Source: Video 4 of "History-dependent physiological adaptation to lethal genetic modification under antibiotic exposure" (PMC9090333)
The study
The authors use a blue-light-activated Cre recombinase to delete a chloramphenicol resistance gene (cat, fused to the red fluorescent protein mCherry) from the E. coli chromosome at chosen times, and follow single cells for days in a microfluidic device, the mother machine, with and without chloramphenicol (Cp).

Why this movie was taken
It is the comparison in which the gene was removed beforehand. Strain YK0085 had already lost mcherry-cat in batch culture, and it gets no blue light here. Cells sit in a narrow growth channel, one end closed (top), with M9 minimal medium flowing past the open end. The medium has no drug at first; 15 µg/mL Cp is added at t = 0 min, marked '+ Cp'. Single panel: phase contrast in grey. Companion movies overlay mCherry-CAT in red; the caption does not say so here, and this strain lacks that gene. The printed clock runs from -600 to 4312 min, about 10 min per distinct frame (estimated). Scale bar 5 µm.

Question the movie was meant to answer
How do cells without the resistance gene grow and divide before and during exposure to Cp?

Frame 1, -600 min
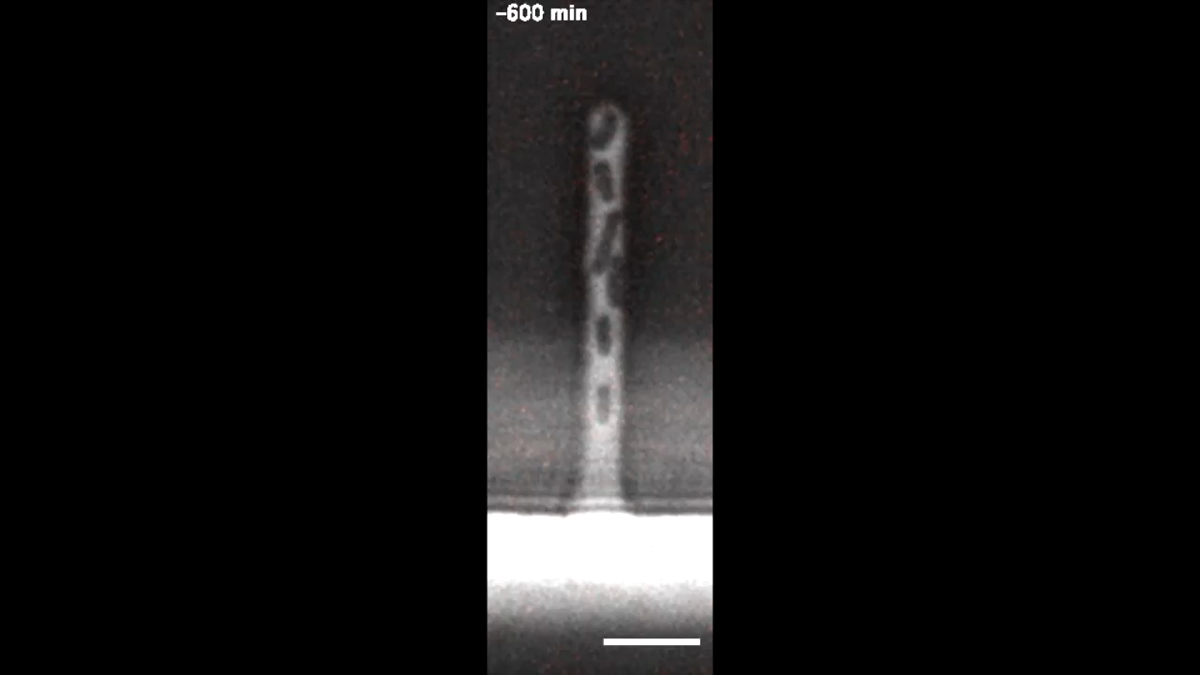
These E. coli cells line a dead-end growth channel and feed on M9 medium that diffuses in from the open end. As they elongate and divide, each lineage should push its outer members toward the flow, where they are washed away, while the cell at the closed end keeps its place as the "mother".

The strain has already lost mcherry-cat, so it cannot make the CAT enzyme, which inactivates chloramphenicol by acetylating it. Chloramphenicol binds the 50S ribosomal subunit and blocks peptide-bond formation; without new protein, growth and division should slow or stop. Cells that lost the gene long ago should also have no inherited CAT to buffer them, and that is what drug addition at 0 min will test.

For now, ten hours before the drug, about six cells sit loosely in the channel. Most are short rods of roughly 2 µm, an ordinary length for E. coli in minimal medium; one near the middle is longer, and medium-filled gaps separate several of them. The gaps could mean recent loading or loss of members toward the flow, and a single frame cannot show which, or how fast the cells grow. The cells stand out as dark phase-dense bodies with no mCherry-like signal above the scattered background specks, as expected without the fusion gene.

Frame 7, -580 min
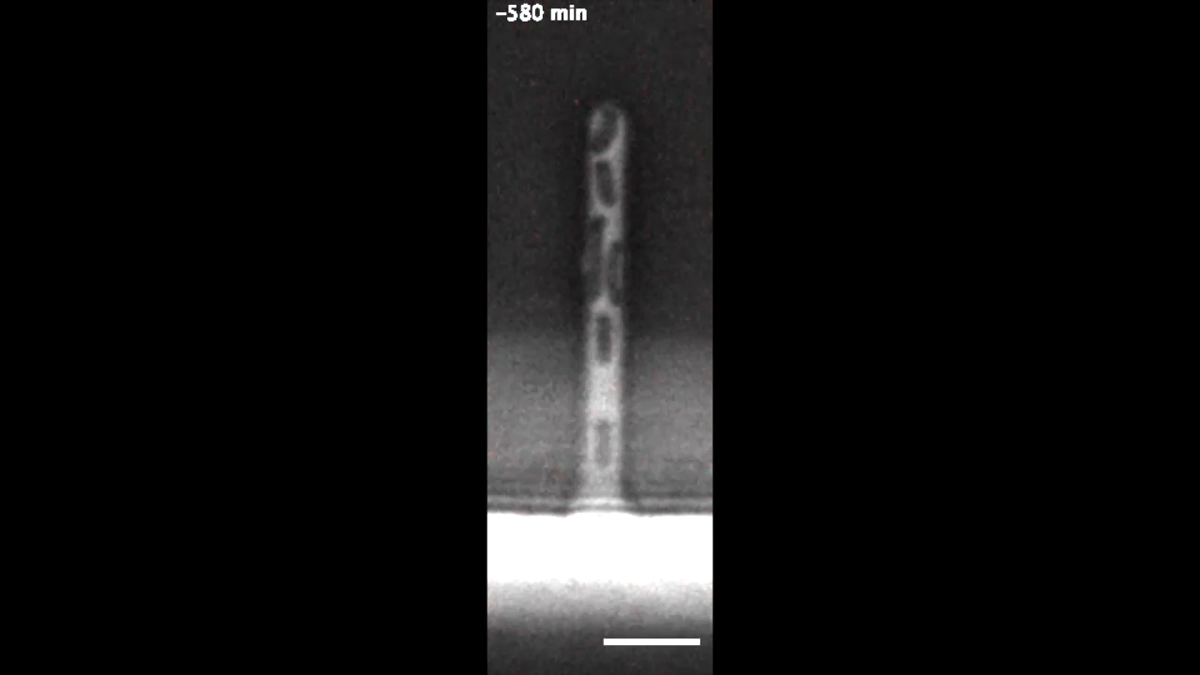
The cells are growing in the drug-free medium. Over 20 min the separated rods lengthen from about 2.0 µm to 2.3-2.4 µm, with the cell just below the side-by-side pair gaining most. If this elongation is exponential, it would double cell length in very roughly 1 to 1.5 h, although blurred cell edges make that rate uncertain. Losing mcherry-cat therefore does not prevent growth without drug, as expected when there is no chloramphenicol to inactivate. Rods that elongate this steadily from 2 µm are probably partway through an ordinary cell cycle, neither arrested nor stunted.

No cell has clearly divided, and six remain. Growth is not yet pushing the whole file outward: the long middle cell has swung alongside its neighbour, which the channel still has room for, while the outermost cell has moved nearly 2 µm toward the opening without touching the cell behind it. That cell probably drifted by diffusion or slight fluid motion.

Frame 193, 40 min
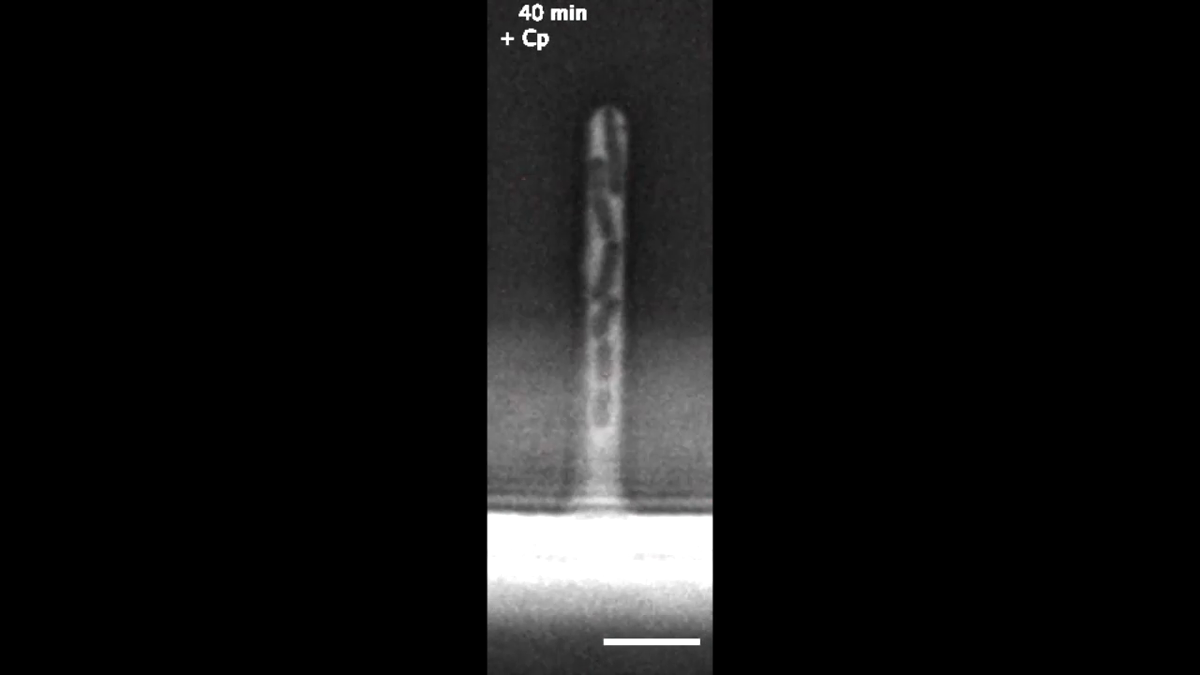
Before the drug, this lineage without cat grew and divided repeatedly, so losing mcherry-cat did not prevent proliferation in plain M9. The rod beside the mother reached about 3 µm and divided by -540 min into two of about 1.5 µm. From about -370 to -270 min, four or five cells became ten or eleven tilted rods packed along the channel, slightly more than one doubling in 100 min. About half of them then vanished between -260 and -250 min, and the channel also emptied well back from its opening around -410 and -370 min. Cells therefore left in groups, by drifting or being drawn out, as well as being pushed; the simple pushing picture in the first note was too strict.

After chloramphenicol arrives at 0 min, growth goes on briefly. The cell at the closed end lengthens from about 3.3 to 4.0 µm in the first 20 min, close to its drug-free pace, and to about 4.4 µm by 40 min, which is already slower. A rod farther out divides between 20 and 30 min. The drug probably takes this long to fill the channel and block most ribosomes, while cells already near the end of their cycle still hold what they need to divide. About seven intact, phase-dense cells remain, without lysis or clear filamentation.

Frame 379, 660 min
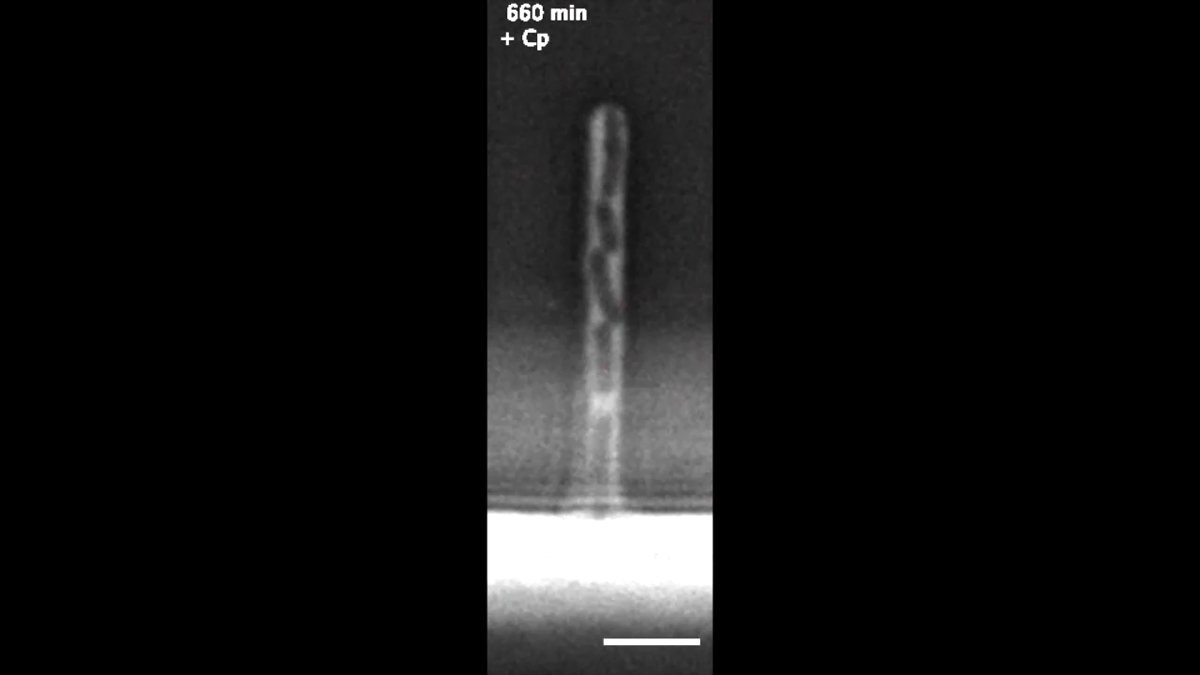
Chloramphenicol slows growth in this lineage without cat several-fold within the first hour, but the cells keep elongating for hours after they stop dividing. The long closed-end cell splits at about 60 to 70 min, leaving a shorter mother, and no later division is visible in the inner file. Translation block by chloramphenicol also stops new rounds of chromosome replication (PMC7818497), so cells already committed probably finish dividing and the rest only lengthen.

Over the first 100 min after the previous view, the long mid-channel rod gains about a third in length and the mother and her new neighbour together about a quarter. That is a doubling time of roughly 4 to 5 h, against 1 to 1.5 h before the drug, and it lengthens further after 200 min. The mid-channel rod still goes from about 3 to 6 µm by 400 min without dividing. Ribosomes are probably largely but not completely blocked.

This slow elongation pushes the file steadily outward, and the three outermost rods reach the opening and are lost at about 160, 260 and 400 min. Overlapping neighbours swing into line at about 390 and 560 min. By 660 min five cells remain: a mother of about 4.6 µm, three neighbours, and the long rod, pale at the opening. All stay intact, which fits a bacteriostatic drug but does not prove viability.

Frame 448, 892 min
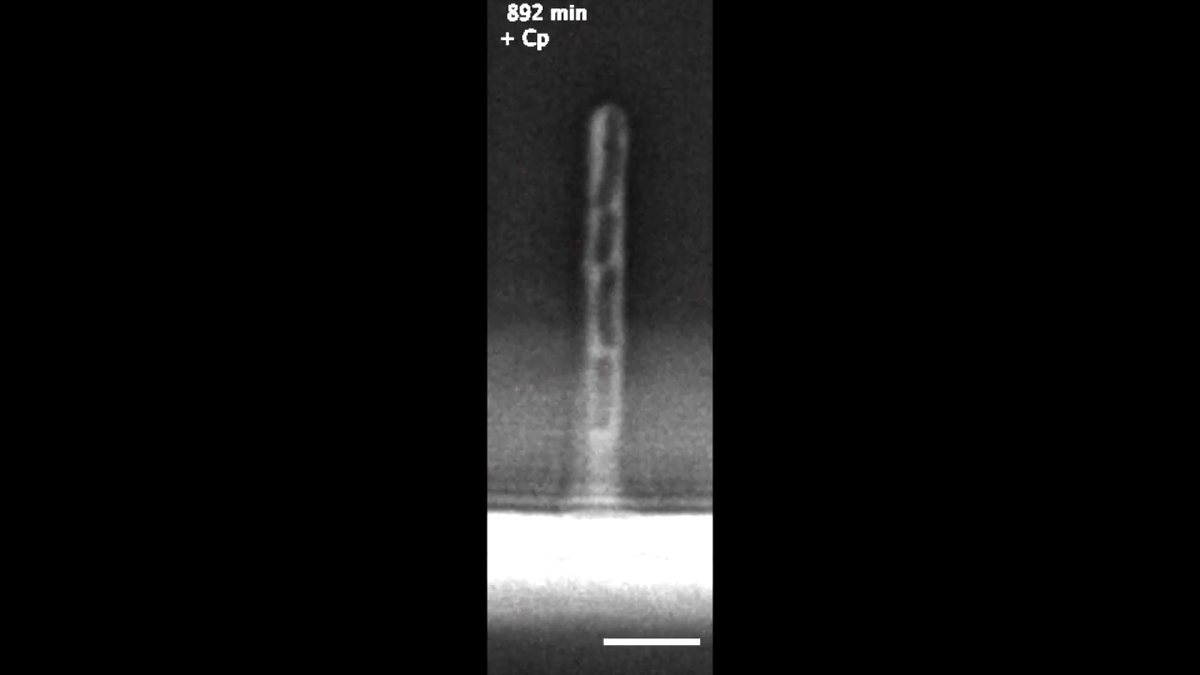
The cells have come close to a standstill under chloramphenicol. The inner four rods stay in the same order for 232 min, and none visibly divides. Their file extends outward by just under 2 µm, about 12% of its length, and some of that comes from tilted, overlapping neighbours swinging into line. Even if all of it were growth, length would take roughly a day to double, against 1 to 1.5 h before the drug. The cell at the closed end remains close to 5 µm long.

The remaining elongation probably depends on incomplete ribosome inhibition and on wall-building enzymes already present. The rods also look somewhat broader, so slow widening may have helped straighten the file, though focus could contribute.

A faint fifth cell probably occupied the outermost stretch and left between 772 and 812 min, with no replacement from behind. The remaining four show no clear lysis, still consistent with bacteriostasis, but their survival is untested.

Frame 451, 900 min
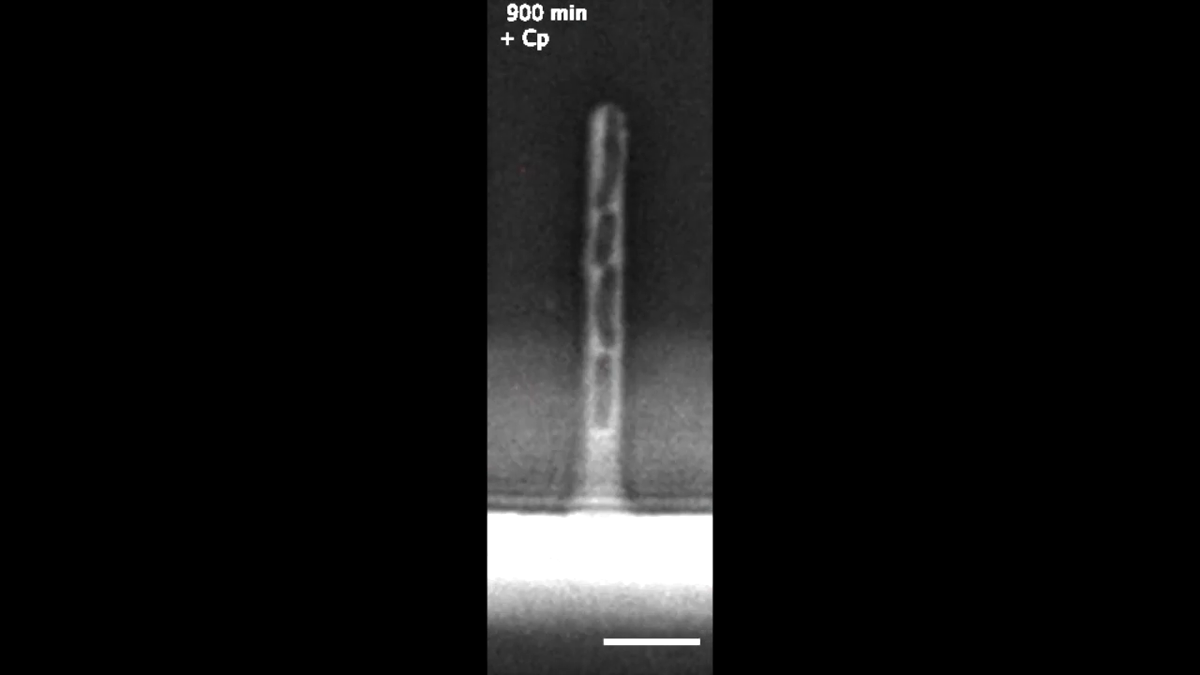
The four cells remain nearly growth-arrested under chloramphenicol. Over these 8 min none divides, leaves or lyses, and the junctions between neighbours and the outer end of the file stay in place to within about 0.2 µm. At the pre-drug doubling time of 1 to 1.5 h, this roughly 17 µm file would have lengthened by more than 1 µm, enough to see. The near-total block on growth therefore still holds, as expected if chloramphenicol keeps most ribosomes inhibited and no CAT is present to inactivate it. The interval is too short to separate complete arrest from the very slow elongation estimated earlier, which would add less than 0.1 µm.

The cells look slimmer and sharper-edged than at 892 min, but a change this fast is probably focus rather than shrinkage. That weakens the earlier suggestion that the rods had slowly widened. Their outlines remain intact, which still does not establish viability.

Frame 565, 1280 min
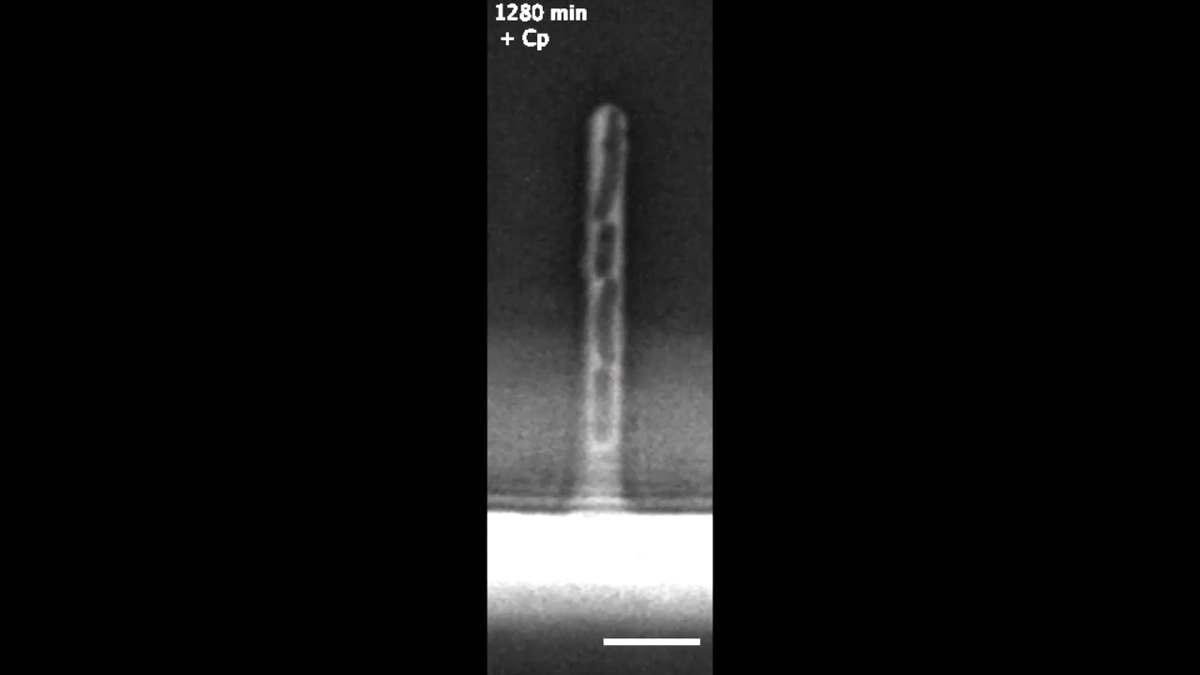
The cells remain almost growth-arrested after 21 h in chloramphenicol, with a trace of elongation concentrated at the closed end. Over 380 min the same four cells keep their order, and the file lengthens by about 0.7 µm, about 4%. At that pace, doubling would take several days, so the earlier estimate of roughly a day probably included cells swinging into line.

Most of the gain comes from the mother's segment, which extends by about 0.6 µm and gradually pushes its neighbours outward; those three barely change length. The mother probably retains slightly more residual protein synthesis or wall-building activity, though a small shift or reorientation could contribute. A faint pale narrowing near its inner end could be an early constriction, but it is too blurred to call a division.

No cell is lost or visibly lysed. Growth has not recovered, as expected for bacteriostatic ribosome inhibition without CAT, but whether these cells could resume growth is untested.

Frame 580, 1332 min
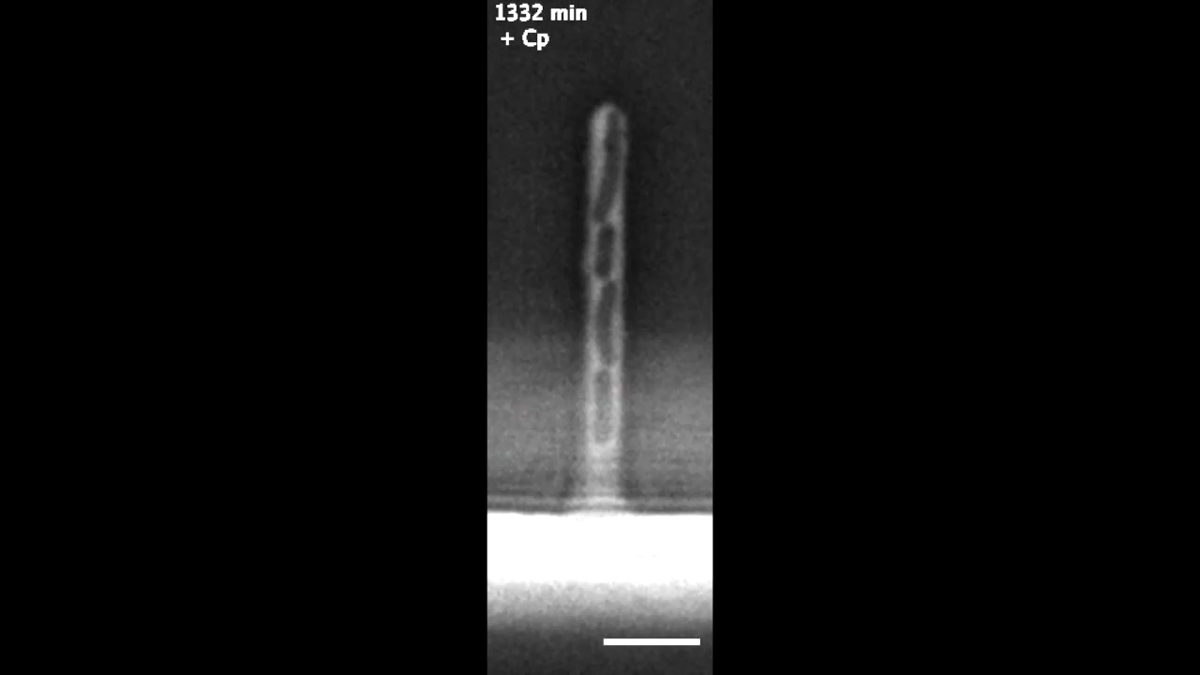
The four cells stay growth-arrested, now about 22 h into chloramphenicol. Over 52 min none divides, leaves or visibly lyses, and the cell junctions and the outer end of the file hold their places to within about 0.1 µm. At the pre-drug doubling time of 1 to 1.5 h, this nearly 18 µm file would have grown by roughly half or more, enough to push the outermost cell into the flow. The slow creep measured up to 1280 min would add only about 0.1 µm, so this interval cannot tell whether it continues or has stopped.

The pale narrowing near the mother's inner end has not deepened; it comes and goes with focus, and the mother still looks like one rod, which weakens the idea of an early constriction. The continued arrest fits sustained ribosome inhibition without CAT to inactivate the drug, but intact outlines cannot separate dormant cells from dead ones.

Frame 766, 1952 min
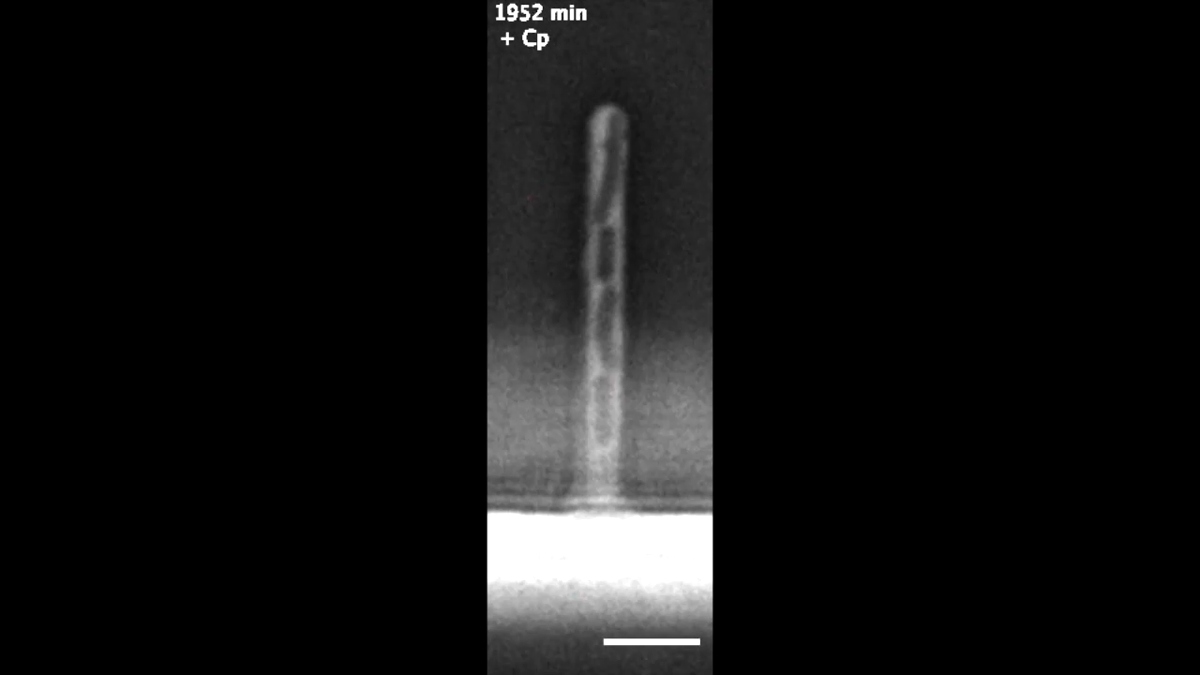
The four cells are now almost completely growth-arrested, about 32.5 h into chloramphenicol. Over the last 620 min, long enough for roughly seven to ten pre-drug doublings, the same four keep their order, and none divides, leaves or visibly lyses. The outer end of the file advances only about 0.2 µm, near the measurement limit, whereas the creep seen up to 1280 min would have added more than 1 µm. The residual elongation has therefore largely faded, probably as the little protein and wall synthesis left under the drug ran down.

The mother's outer end, against its neighbour, moves by only about 0.1 µm, so its earlier slight growth advantage did not last. The small shift instead appears at the far end of that neighbour, which may have lengthened or merely slid.

The outer two cells look slightly paler than before, and so does the mother's half nearest the closed end, while the second cell keeps its contrast. Lost cell mass could do this, but so could local focus or tilt, so fading does not show death. Without CAT, this lineage shows no sign of recovery.

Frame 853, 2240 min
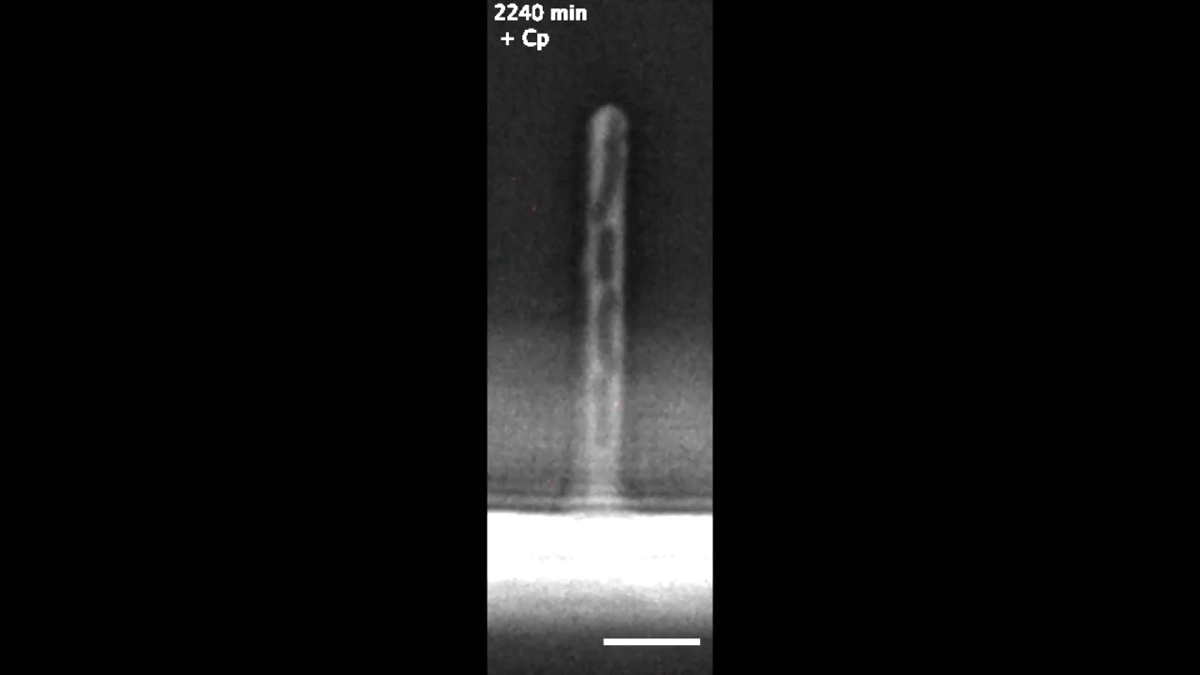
The four cells remain growth-arrested, now about 37 h into chloramphenicol. Over 288 min, roughly three to five pre-drug doublings, none divides, leaves or visibly lyses. Junctions hold their places, and the outer end of the file moves by no more than about 0.15 µm, within frame-to-frame variation. This supports the earlier conclusion that residual elongation has faded, as expected if ribosomes stay inhibited and no CAT inactivates the drug.

The cells' contrast rises and falls together with focus, and the outermost cell regains a clear outline at 2192 min before blurring again. That weakens lost cell mass as the reason the outer cells looked paler at 1952 min. The darker spot at the mother's outer end, where it meets its neighbour, is also probably blur rather than a septum.

A tiny fluorescent speck beside the outermost cell is not a cell-wide signal and gives no evidence of mCherry-CAT. The cells keep their shape, but whether they remain viable is unknown.

